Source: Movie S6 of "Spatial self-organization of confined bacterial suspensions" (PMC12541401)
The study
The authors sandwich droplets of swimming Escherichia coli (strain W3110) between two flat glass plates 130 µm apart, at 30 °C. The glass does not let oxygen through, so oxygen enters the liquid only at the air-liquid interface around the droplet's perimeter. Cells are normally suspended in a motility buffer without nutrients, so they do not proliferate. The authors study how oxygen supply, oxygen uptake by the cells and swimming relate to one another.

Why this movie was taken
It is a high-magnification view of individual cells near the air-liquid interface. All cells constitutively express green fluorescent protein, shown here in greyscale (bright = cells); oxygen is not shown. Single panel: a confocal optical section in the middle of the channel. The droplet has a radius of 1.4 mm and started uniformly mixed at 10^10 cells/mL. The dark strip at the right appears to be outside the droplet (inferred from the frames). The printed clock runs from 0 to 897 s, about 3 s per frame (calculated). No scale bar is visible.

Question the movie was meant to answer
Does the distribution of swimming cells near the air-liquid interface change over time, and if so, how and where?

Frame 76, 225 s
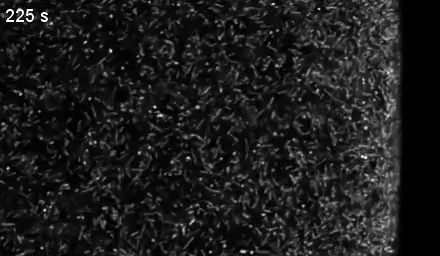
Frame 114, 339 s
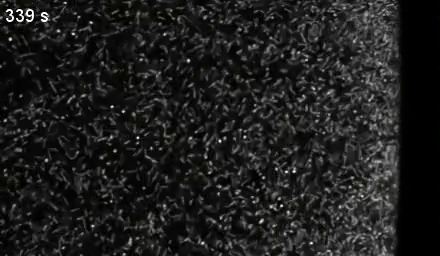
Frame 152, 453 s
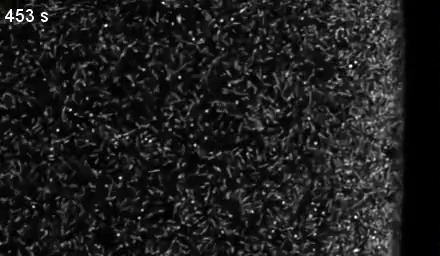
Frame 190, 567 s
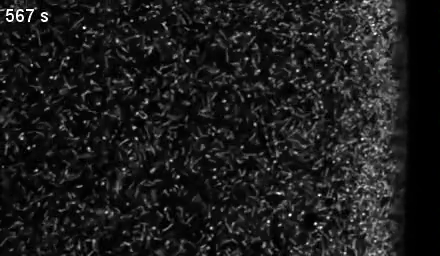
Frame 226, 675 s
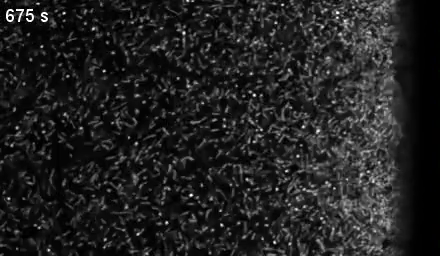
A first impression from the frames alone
The band widens as it becomes denser, although crowding should steepen the oxygen gradient. Seen: crowding fades over a few cell lengths early, but over about ten by the end, while the band also gets denser. At fixed uptake per cell, more cells at the source should consume oxygen nearer the edge and confine attraction there, as the brief tightening near 567 s would suggest. The later widening goes the other way. Inference: uptake per cell may fall, letting oxygen in deeper. Aerotactic sensing may instead saturate in oxygen-rich liquid near air, or crowding and mutual stirring may weaken drift or increase spreading. These causes predict different oxygen profiles.

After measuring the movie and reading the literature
Bacterial band near air narrows, then widens
In one movie, the band of swimming bacteria at a drop's air edge gets wider, narrower and wider again over 15 minutes, but away from the last 25 micrometres, where the picture becomes blurred, it ends no wider than at its early peak.

Bacteria in a thin drop swim toward the air edge, where oxygen enters. The first reader saw their band grow wider as it grew denser, and thought this odd because more cells should use up oxygen nearer the edge.

The test that matters most went against a simple net widening. When I leave out the last ~25 µm, where the picture blurs, the band at 880 s is no wider than at 270 s: 120 against 136 pixels for fits starting at x=330, and 130 against 149 at x=300. It is wider in only 1 of 4 fit zones, the one nearest the edge.

In that near-edge fit the width rises, falls and rises: 50 pixels at 60 s, 92 at 270 s, 55 at 570 s, 112 at 870 s, or about 18, 33, 20 and 40 µm on an inferred scale. Widening occurs in 6 of 6 steps between 600 and 780 s, and the rise from 600 to 880 s is present in 4 of 4 fit zones, though noisy farther in. So a time-varying width is seen, in one movie of one drop.

Why is untested. Cells do keep arriving: in-focus detail rises in all four zones measured after 600 s. But haze appears outside the edge, near-edge detail weakens and the brightest column moves inward during the same period. I infer that a changing meniscus or focal plane, with blur in dense layers, makes most of the net widening. It cannot explain the first widening, which precedes the haze.

Density alone does not set the width: at matched density the early band was wider in 20 of 20 overlapping comparisons. Crowding-weakened aerotaxis after 600 s stays possible, since drift suppression at high density is known, but I give it a low probability.

Simulations support the reader's direction but only mildly: feedback of crowding on uptake narrows the final band from 97 to 81 µm under assumed logarithmic sensing, which fits the end but not the middle of the movie. The authors' law at stated uptake makes almost no band; tripled uptake makes a strong, narrowing one. Thus the expected tightening depends on unmeasured oxygen near the edge.

The paper shows three time points of this experiment, in Fig. 2C, and measures no width. No other movie resolves the band. A z-stack of the meniscus with oxygen imaging, fast tracking and a non-motile control in the same view would decide.

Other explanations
Crowding weakens aerotaxis or increases spreading (15%). For: width and density rise together at 570-840 s (Spearman 0.95); suppression of drift at high density is known (PMC6877613). Against: at matched density the band was wider early in 20 of 20 window pairs; net widening is lost away from the edge. Swimming at each depth untested: frame correlation at 3 s is ~0 everywhere, without a positive control.

Uptake per cell falls, or oxygen supply and uptake differ from the stated values (15%). For: results are very sensitive to uptake. In my version of the authors' law, stated uptake gives 1.14-fold enrichment at 890 s, doubled uptake 3.2-fold but broad (L ~297 µm), tripled uptake 15-fold with L narrowing 140 to 29 µm from 270 to 870 s; four-fold density gives a 45-fold edge peak. So the reader's expected tightening does occur when edge oxygen falls low enough. In S5 the oxygen gradient near the edge flattens over an hour, but that drop is 4 times denser and the scale is relative. Against: no run was made with falling uptake, and no oxygen was imaged here.

Saturating aerotactic sensing (5%). At the stated uptake it makes almost no band; with tripled uptake it can, so the law itself is not excluded.

Whole effect optical (10%). Against: first widening before any haze and rising in-focus variance in all zones.

Evaporative carriage: at 0.05 µm/s it brings 45 µm of suspension in 900 s, against ~260 µm equivalent gained (calculated), at most about a sixth.

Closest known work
Nearest opened: PMC12541401, the source. Same accumulation, and net broadening visible in Fig. 2C. Left as new: only the measured time course (wide, narrow, wide) in this one movie.

PMC6877613 (opened, passages): E. coli chemotactic drift peaks at intermediate density and is strongly suppressed at higher density. Same possible mechanism; differs in imposed gradient, no air edge, no self-made oxygen gradient.

PMC5516866 (opened, passages): B. subtilis in imposed oxygen gradients gives mostly exponential profiles, response follows relative gradient. Differs in species, steady state, no uptake feedback.

PMC2851563 and PMC6525433 (search openings only, not opened): logarithmic-gradient drift model for E. coli; aerotaxis band model for Azospirillum.

Seven searches in all found no report of an air-edge band narrowing then re-widening; they cover openly licensed titles and abstracts only.

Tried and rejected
Monotonic net widening in the sharply imaged zone: not found; larger at 880 s than 270 s in 1 of 4 fit zones. Width as a single function of density: rejected, 20 of 20 matched pairs wider early, overlapping windows. Spot counts and band-pass variance as blur-free measures: saturate near the edge. Frame-to-frame correlation: uninformative. My first view that the authors' saturating law cannot make such a band: withdrawn, it can with tripled uptake or four-fold density. Re-implemented models were not checked against the authors' code. Logarithmic chi 1600 and 3200 also tried; 3200 fits the end better (0.05) but midway worse (0.50 at 570 s). S5 oxygen: relative scale with an assumed anoxic brightness.

